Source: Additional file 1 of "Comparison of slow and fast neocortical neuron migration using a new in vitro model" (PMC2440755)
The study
The authors dissociate embryonic mouse (Swiss Webster) dorsal neocortex, plate the cells on poly-D-lysine and, after one day in vitro, add an anti-adhesive agent (293 Serum Free Medium or dextran sulfate), giving "lattice cultures": clusters of cells joined by bundles of fibres. They use time-lapse imaging to measure the behaviour of cells lying on the fibres.

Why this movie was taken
It is part of the basic description of the lattice culture and accompanies the time-lapse stills in the first figure. It is a single-panel, greyscale transmitted-light view, with no fluorescent marker. Labels at the start name a cell dense node, a fiber fascicle (bundle of fibres) and an apposed cell (a cell sitting on the fascicle); later frames are unlabelled. Time-lapse images in the study were taken with a webcam on a microscope inside an incubator, every 2-5 min. The exact interval, total duration, scale, culture age (E15 or E17 equivalent) and inducing agent are not stated for this movie. No clock or scale bar is visible in the frames supplied.

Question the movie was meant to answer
What do fibre-apposed cells do over time, and does their position relative to the fibre and the node change?

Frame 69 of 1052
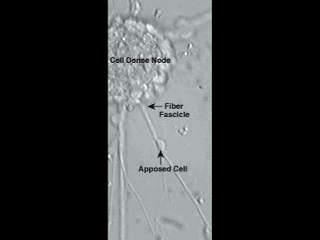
These embryonic mouse cortical cells have sorted themselves into a lattice: once the anti-adhesive agent weakens their grip on the polylysine, cells hold to each other rather than to the dish, and their processes bundle into fascicles. The node shows this as a compact mound of rounded somata, while the surrounding substrate is nearly bare apart from a few isolated cells or fragments. Several fascicles leave the node's lower margin, and their straight course suggests they are under tension. Without a marker, I cannot tell axons from radial glial processes within them.

In the developing cortex, newborn neurons migrate along radial glial fibres or axons by extending a leading process, gripping the fibre through adhesion molecules, and pulling the nucleus forward with microtubule motors and actomyosin. The culture offers a simplified version of that track, and the movie asks whether fibre-apposed cells move along it, and in which direction relative to the node.

At present one cell sits partway along a fascicle, its soma bulging to one side while staying closely applied to the fibre, as adhesion to it would produce. A fine process runs from near this cell onto open substrate, though its owner is uncertain. One frame cannot show whether the cell is migrating, paused or stationary.

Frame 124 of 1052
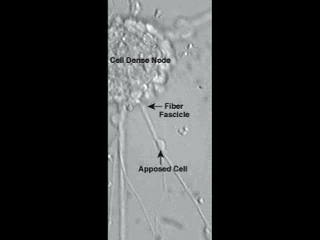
The culture shows no biological change over this interval: the apposed cell keeps the same position and outline on its fascicle, the somata at the node's edge hold the same shapes, and the fine process on the open substrate neither grows nor retracts. This should not be read as a pause in migration. Living cortical cells usually ruffle, shift and jostle even when they are not travelling, and here even the delicate fibre tips and loosely attached cells or fragments stay fixed, so the movie is probably holding one image while the labels are displayed.

The useful result is a starting position: the apposed cell sits a few soma lengths from the node along its fascicle. Whether it later moves toward the node, away from it or not at all can be judged against that point.

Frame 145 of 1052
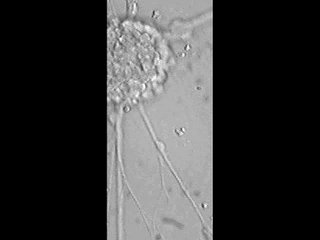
The culture is now visibly alive: once the labels clear, the image stays held, then the cells change together, which supports the earlier reading that the opening was a still. At the node's margin, the somata change outline and jostle while the mound stays compact, as expected if actomyosin keeps reshaping cells that remain bound by cell-cell adhesion.

The apposed cell flattens against its fascicle, bulging less than before. It may lie slightly farther from the node, but by only about a fifth of a soma length after allowing for a small shift of the whole field, too little to call migration. A change in its grip on the fibre or in its cytoskeleton could explain the flattening; so could a slight roll around the fibre.

The fine process beside it remodels more clearly. Its stem now bends into the arm on the apposed cell's side, which had been only loosely aligned with it, as if the neurite were re-routing along that arm. The other, fainter arm toward the lower neurites is hard to see here, but too weak in contrast to call withdrawn. The owner of the process remains uncertain.

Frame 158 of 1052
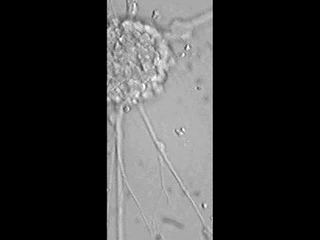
The culture does not change over this interval: one recorded image is being held, so the apposed cell keeps its low profile at the same place on the fascicle and the node keeps its outline. Nothing here can be read as a pause.

The held image does sharpen as it is shown, and that brings out a faint strand running from the bend of the fine process to the thin fibres below, which also meet the branch leaving the neighbouring fascicle. Its gradual appearance is a display effect, not a neurite growing across the gap. In the opening still a faint arm of the same process already pointed this way, so the link was probably there before the apposed cell flattened.

The strand still says something about the system. In cultures on a poorly adhesive dish another neurite is probably a better foothold than the substrate, so cross-links of this kind, if stabilised, could seed new fascicles. Whether the strand is a true adhesion or merely two neurites crossing at different heights cannot be told from this contrast.

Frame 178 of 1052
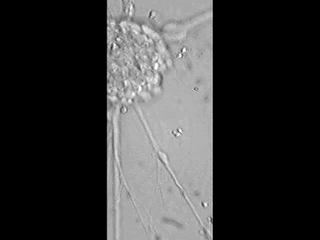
The apposed cell is now migrating, away from the node. After allowing for a small drift of the field, its soma has moved about one soma length along the fascicle, in two similar steps. The steps probably reflect how often images were recorded, so they do not establish saltatory movement. The soma has become more spindle-shaped, as expected if it grips the fibre while microtubule motors and actomyosin move the nucleus. No leading process can be separated from the fascicle.

The fine process stays rooted near its earlier position as the soma passes, so it more likely branches from the fascicle than belongs to this cell, though a trailing process remains possible. This also argues against the whole fascicle simply sliding.

The bridge to the lower neurites is lost early in the interval, so that contact was transient. A faint strand later lies beside the neighbouring fascicle's branch; the freed neurite may have reattached there. Somata at the node's margin rearrange, but the mound stays cohesive.

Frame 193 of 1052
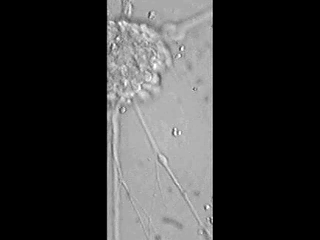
The apposed cell has slowed or paused after its run away from the node. Once field drift is allowed for, its soma advances at most a fraction of a soma length, in one recorded step, and then holds, probably because the same image is repeated, so the hold itself says nothing about a stop. The soma also becomes rounder and bulges more evenly around the fascicle. Actomyosin contraction behind the nucleus could do this, as could a slight roll around the fibre, so a small apparent advance may be partly shape change.

The fine process persists behind the soma, and a faint strand again seems to run from it toward the lower neurites, where the thin fibre beside the neighbouring fascicle's branch now bows and kinks. If the strand is real, the contact has re-formed and may be pulling on that fibre, suggesting neurites here repeatedly test one another.

Somata within the node shift and round up, but none visibly leaves it.

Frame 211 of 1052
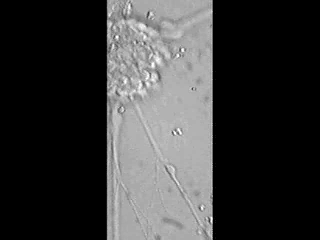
The apposed cell resumes migrating away from the node, so its slowing was brief. Allowing for slight drift, its soma advances about one soma length in two recorded steps, a smaller one and then a larger one. The image repeated between them cannot reveal a pause. The soma now bulges to one side yet stays applied to the fascicle, so its adhesions probably turn over while the cytoskeleton carries the nucleus forward. The fascicle has sharper contrast ahead of the soma than behind, perhaps because a leading process lies along it, but focus could also explain this.

The fine process keeps its root and is now clearly separated from the soma, strengthening the case that it branches from the fascicle. Its distal end forks again, one arm heading toward the lower neurites and the other reaching farther across the substrate.

A new swelling widens the neighbouring fascicle beside the node. It may be a soma entering that track, or fibres spreading apart. Somata at the node's margin rearrange, while the mound stays cohesive.

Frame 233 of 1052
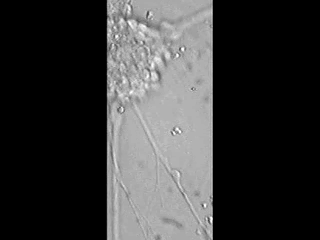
The apposed cell is still migrating away from the node, passing its soma forward by perhaps two-thirds of a soma length in the one recorded step here. Its soma now bulges to one side as a rounder knob, while the fascicle just behind it looks wider. That wedge could be a trailing process or rear cytoplasm not yet drawn in, as expected if actomyosin pulls the rear forward after the nucleus, but fibres loosening behind the cell would look the same.

The fine process stays rooted on the fascicle well behind the soma and its proximal part is more distinct, perhaps thickened by cytoskeleton or by a second neurite joining it, or simply better focused. Its distal arms look shorter or fainter, so their earlier reach was probably exploratory.

The neighbouring fascicle now separates into distinguishable strands below the node, which favours fibres spreading apart over a soma entering, though it does not exclude one. Marginal somata round up and shift, yet none leaves.

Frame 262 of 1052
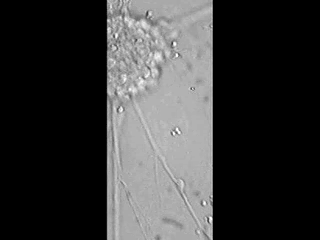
The apposed cell keeps migrating away from the node, its soma gaining a little under one soma length in two recorded steps, a smaller one and then a larger one. Its profile becomes lower and more elongated against the fascicle. The widening just behind it is gone, while a slight thickening stays near the root of the fine process. The cell may have drawn in its rear by actomyosin contraction, but a thickening left behind would fit loosened fibres better.

The fine process stays rooted but looks fainter, which weakens my idea that its base had been reinforced; its fork is no longer distinct.

The neighbouring fascicle reorganises in the later step: its swelling resolves into separate strands and a thin web, further favouring spreading fibres over an entering soma. The strand leading to its branch now appears interrupted at the junction, through either detachment or a shift out of focus.

One small round cell or fragment moves closer to the node while its neighbour barely moves, perhaps pulled by an unseen process. Node somata rearrange without leaving.

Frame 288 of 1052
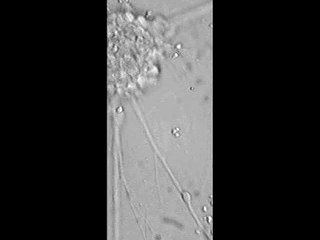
The apposed cell continues away from the node, its soma advancing about one soma length in three recorded steps: two similar, then a much smaller one. It also changes from a one-sided knob into a pear shape that straddles the fascicle and tapers forward. That taper could be the base of a leading process, with the nucleus being drawn in behind it, although a roll around the fibre could contribute.

On the neighbouring fascicle, the strand is continuous with its branch again, so the earlier interruption was either brief or a focus effect. Farther along, this branch splays into several fine neurites, probably through new outgrowth or unbundling. The fine process keeps its root and roughly its reach.

Faint filaments now extend from the node's side past the two small round cells or fragments, and the one that had moved inward is displaced outward again. This makes a tethering process more plausible, but does not prove pulling. Marginal somata reshape without leaving.

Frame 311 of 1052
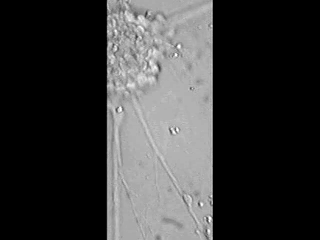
The apposed cell slows again. Its soma gains no more than about a quarter of a soma length away from the node, in the single recorded step here, and changes from a forward-tapering pear to a rounder knob on one side of the fascicle. If the nucleus has moved up into the base of a leading process, such rounding would be expected, but a roll around the fibre would look similar and could account for part of the small advance. One step cannot establish a pause.

On the neighbouring fascicle, the strand again ends short of its branch, whose base now lies closer to the main bundle. Focus also shifts, so the gap may be optical, but the changed alignment suggests the strands are sliding or re-pairing. The splayed neurites are fainter, through re-bundling or defocus, while the fine process keeps its root and roughly its reach.

A round cell or fragment on the substrate lies closer to the apposed cell, probably loosely attached or drawn by an unseen process. Node somata reshape, with none leaving.

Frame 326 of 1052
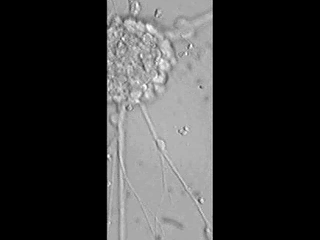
The apposed cell has almost certainly not run back to the node: the movie appears to have restarted from its opening image, now without labels. In one step the soma returns to its starting place just on the node side of the fine process's root, the process regains its original fork and the neighbouring branch becomes continuous. Cells and neurites would not all reverse together, and everything then stays fixed, so this is a held still rather than a pause.

The jump lets start and end be compared. Using that root as a landmark, the apposed cell travelled roughly five soma lengths away from the node, matching the sum of its earlier steps. Such net outward movement, with the root staying behind, fits active migration along the fibre better than fascicle sliding.

The node had moved too. Relative to debris fixed on the substrate, its visible somata, from lower to upper margin, ended about three-quarters of a soma length farther from the apposed cell's fascicle, so the mound crept as one body, probably pulled by fibres on its far side. Meanwhile, the neighbouring fascicle went from a compact bundle to one spread at the node, so the track itself was being remodelled.

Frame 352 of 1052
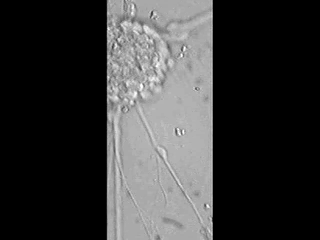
The culture is replaying its first outward run, not starting a second one. After the held opening image, the apposed cell flattens, the stem of the fine process bends into the arm on that cell's side, the faint link from it to the lower neurites is lost, and the soma moves off from the node, as in the first run. This supports the restart reading, and the repeat must not be counted as independent evidence of direction.

Seen again, the timing is clearer: neurites remodel first, with little soma displacement, and the soma then advances roughly half to two-thirds of a soma length in one recorded step. The link, already faintly present in the opening image, is lost in that same step. The moving cell could have disturbed it, but coincidence is equally possible, since the fine process stays rooted beside the fascicle as the soma reaches it.

At the node's margin, one rounded bulge becomes distinct, either a bleb or a soma squeezed outward, and stays attached. A round cell or fragment lying against the distal part of the apposed cell's own fascicle shifts off it, suggesting weak adhesion.

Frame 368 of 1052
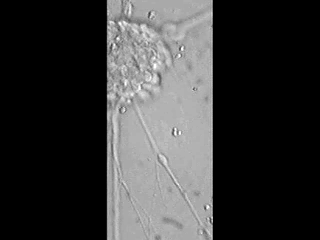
The apposed cell is again repeating its early run away from the node and then slowing, so this supports the order of events but adds no independent sample. Allowing for drift, its soma advances about a third of a soma length in one recorded step, then less in the next, while changing from a one-sided bulge to a compact spindle straddling the fascicle. Nuclear movement powered by actomyosin and microtubule motors could do this, though a roll around the fibre may contribute.

The fine process fades and its end looks shorter, through retraction or defocus. Its root is hard to separate from the soma's rear here, so this interval alone cannot show who owns it. The thin fibre beside the neighbouring fascicle's branch bows outward and the branch kinks at its junction, probably as tension between the strands shifts.

At the node's margin, the earlier bulge merges into a smoother edge, while a rounded soma lower down becomes sharply outlined. Cells rearrange locally without visibly leaving, although focus changes too.

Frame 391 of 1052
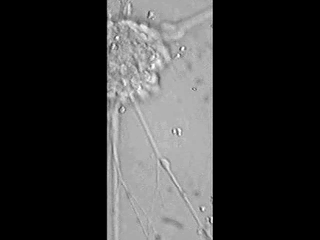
The apposed cell is still replaying its early run, resuming slow migration away from the node. After allowing for drift, its soma advances about a third of a soma length in the single recorded step, and changes from a straddling spindle to a one-sided bulge. Nuclear movement along the fibre would explain this, though a roll could add to it. The fine process still meets the fascicle at the soma's rear rather than advancing with it, which again favours a branch of the fascicle over a trailing process.

That process now forks, with one faint arm pointing toward the lower neurites and another keeping roughly its earlier reach. A new side branch, a second neurite or better focus could reveal the extra arm. The neighbouring branch loses its kink at the junction, as expected if tension between strands eased.

At the node, somata around the fascicle's root shift, exposing more of its base, and one upper marginal soma gains a sharp outline. None visibly leaves.

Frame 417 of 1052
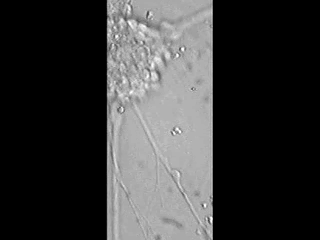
The apposed cell continues its replayed run away from the node, passing clear of the fine process's root and gaining a little over one soma length in two recorded steps of similar size. In the first its soma becomes a pear straddling the fascicle and tapering forward; in the second it becomes a one-sided knob with a widened stretch of fascicle behind it. Nuclear advance into a swollen process base, with the rear still to be drawn in by actomyosin, would give this order, though a roll around the fibre and loosened strands remain alternatives.

The fine process stays anchored as the soma leaves, while its arm toward the lower neurites fades in the second step, suggesting a weakly held contact or defocus. Beside the node, the neighbouring fascicle widens first and then flares into a wedge, again resembling splaying fibres.

The node's smooth upper margin breaks into separate rounded somata, probably as flattened marginal cells draw in or rearrange, with focus contributing. All remain attached.

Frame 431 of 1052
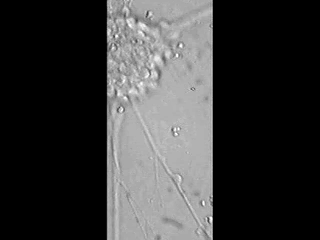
The apposed cell extends its replayed migration away from the node, its soma gaining a little over a third of a soma length in one recorded step; the identical images afterwards cannot show a pause. The widened fascicle just behind the soma narrows as the cell moves, while a slight thickening stays near the fine process's root. Actomyosin could be drawing in the rear after the nucleus, but the stationary thickening is probably loosened fibre.

In the same step the fine process keeps its root and its longest reach but loses its shorter arm, through retraction, zippering onto the other arm, or defocus. On the neighbouring fascicle, the branch's continuity breaks at the junction, as strands slip apart or leave focus.

Within the node, one soma near the margin changes from a compressed crescent to a broader, rounder outline, perhaps as crowding neighbours shift or it rises into focus. Rounding before division is possible, but nothing here shows it. The mound stays cohesive.

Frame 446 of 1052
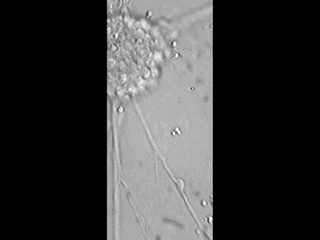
The apposed cell continues its replayed run away from the node, its soma gaining about half a soma length in a single recorded step; the repeated images that follow cannot show a pause. Its knob becomes lower and more elongated along the fascicle, consistent with adhesions spreading along the fibre as the nucleus is carried forward, or with a slight roll. The fine process stays rooted behind it but fades, through thinning or defocus.

In the same step, the neighbouring fascicle's wedge opens into distinct strands with a thin web between them, and one strand now ends beside its branch instead of lining up with it. Lateral slippage or unzippering would explain this better than a soma entering.

Inside the node, the soma that had broadened is narrower and crescent-like again, making crowding or focus likelier than rounding for division. One small round cell or fragment shifts inward while its neighbour stays, so local tethering remains possible.

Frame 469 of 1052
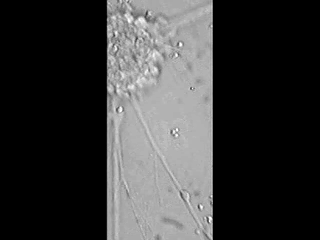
The apposed cell continues its replayed migration away from the node, its soma gaining about one soma length in two recorded steps of similar size. It also changes from a low, one-sided knob to a pear straddling the fascicle and tapering forward. Drawing the nucleus into a swollen leading-process base would give this shape, though a roll is not excluded.

The thickening left near the fine process's root has smoothed out. Loosened strands have probably zippered together again; rear cytoplasm finally drawn in is less likely because the soma is already far ahead. The fine process stays behind, but its join to the fascicle is less distinct.

The neighbouring branch regains continuity in two stages, first as a kinked junction and then as a straighter strand, suggesting lateral re-pairing, with focus contributing.

A filament from the node becomes clearer beside the two small round cells or fragments, one of which shifts outward in the first step, so tethering remains plausible. Node somata reshape without leaving.

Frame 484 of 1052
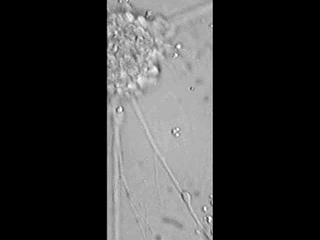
The apposed cell nearly stalls in its replayed run away from the node: its soma gains only a small fraction of a soma length in one recorded step, and the identical images that follow cannot show how long it lingers. It keeps its forward-tapering pear shape, slightly slimmer, so it is probably still gripping the fibre and polarised outward, with adhesion turnover or nuclear pulling slower for the moment. A slight roll could account for much of so small an advance.

Neurites remodel more than the soma moves. The neighbouring branch splays into several fine, crossing neurites at its far end, through outgrowth or unbundling. The fine process keeps its root while its distal part swings slightly toward the apposed cell's fascicle.

At the node's margin, adjoining somata merge into a sharper-edged bulge, through compaction or a focus change, and stay attached. One small round cell or fragment outside moves toward its neighbour, while another shifts away from the apposed cell's fascicle, suggesting weak anchorage.

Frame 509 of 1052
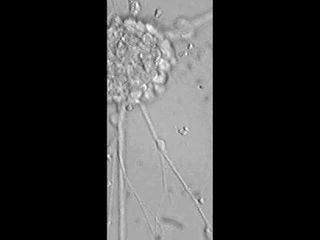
The apposed cell reaches the end of its replayed outward run, then the movie restarts a second time, so its apparent return to the node is not migration. Before the restart its soma makes one small advance and rounds into a one-sided knob, as on the first pass. Everything then reverts together to the opening still. All the passes so far are therefore one run by one cell.

Comparing the end with the start again gives about five soma lengths of travel, whether measured from the fine process's root or from debris on the substrate. The node's lower margin also lies somewhat less than one soma length farther back at the end: at the start it touches a small round body that ends up clear of it, with more fascicle exposed. This is not mainly shrinkage, because the upper margin advances by a similar amount toward fixed debris there. The node therefore slides as a unit, as a poorly anchored mound would if fascicles on its far side pull harder. In other neuronal cultures, tension in fascicles is proposed to draw clusters together (PMC3222678). Focus also changes, and a little compaction remains possible. The shift adds slightly to the cell-node distance, but migration accounts for most of it.

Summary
Embryonic cortical cells in this lattice culture hold to one another in a compact node, and their bundled processes form fascicles that serve as tracks for migration. After a held opening image (frames 69-124), the cells begin to change by frame 145. One fascicle-apposed cell at first flattens with little displacement while a nearby fine neurite bends (145; 158 shows the same recorded image). It then migrates away from the node (by 178), slows (193), advances again (211-288) and slows once more (311), covering about five soma lengths. A faint link from the fine neurite to lower neurites, hinted at in the opening image, is lost as the soma moves off. The soma alternates between spindle, pear and knob shapes, probably as adhesion turnover, microtubule motors and actomyosin move the nucleus, although rolling could contribute. Meanwhile the neighbouring fascicle spreads beside the node, and the node itself shifts as a unit by about three-quarters of a soma length away from the fascicle, its somata rearranging without visibly leaving. The opening image returns at 326 and 509, and the run between them is a replay, so these frames contain one run by one cell, recorded in only 14 distinct images. Real elapsed time is unknown.

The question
The movie answers this partly. For this cell the answer is clear: it stays apposed to its fascicle, moves along it and ends farther from the node. Frames 69 and 311 give the start and end, with 193 between them; 417 repeats the mid-run. The fine neurite's root stays behind as the soma passes, which argues against whole-fascicle sliding, and the node's own shift accounts for only about a seventh of the added distance. The soma either straddles the fibre or bulges on one side, always the same side, so it may roll slightly but is not seen to circle the fibre. One cell cannot show whether outward movement is typical. Speed and true pauses cannot be measured without a time scale, and fibre identity is unknown.

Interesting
1. The soma tapers forward and then rounds into a knob (288-311, repeated in the replay). This could be the nucleus entering a swollen leading-process base, as described for locomoting cortical neurons (PMC5532600). Confidence is low to moderate, since rolling looks similar. Label nuclei, centrosomes and membrane, image faster in three dimensions, and inhibit myosin II or dynein.

2. The neighbouring fascicle opens into strands beside the node while its branch repeatedly loses and regains continuity (262, 288, 311; 431-469 in the replay). The track may unzip and re-zip under changing tension or adhesion. Confidence is moderate for spreading, low for cause. Label fibres sparsely with axonal and radial glial markers, then block L1 or NCAM, or cut single strands by laser.

3. The whole node creeps away from the apposed cell (69 versus 311): its lower margin leaves a fixed round body while its upper margin nears other fixed debris. Tension in fascicles on its far side may be towing a weakly anchored mound, as proposed for other neuronal clusters (PMC3222678). Confidence is moderate for the shift, because focus changes, and low for cause. Track labelled nuclei in image stacks, vary the anti-adhesive dose, and cut fascicles on either side.

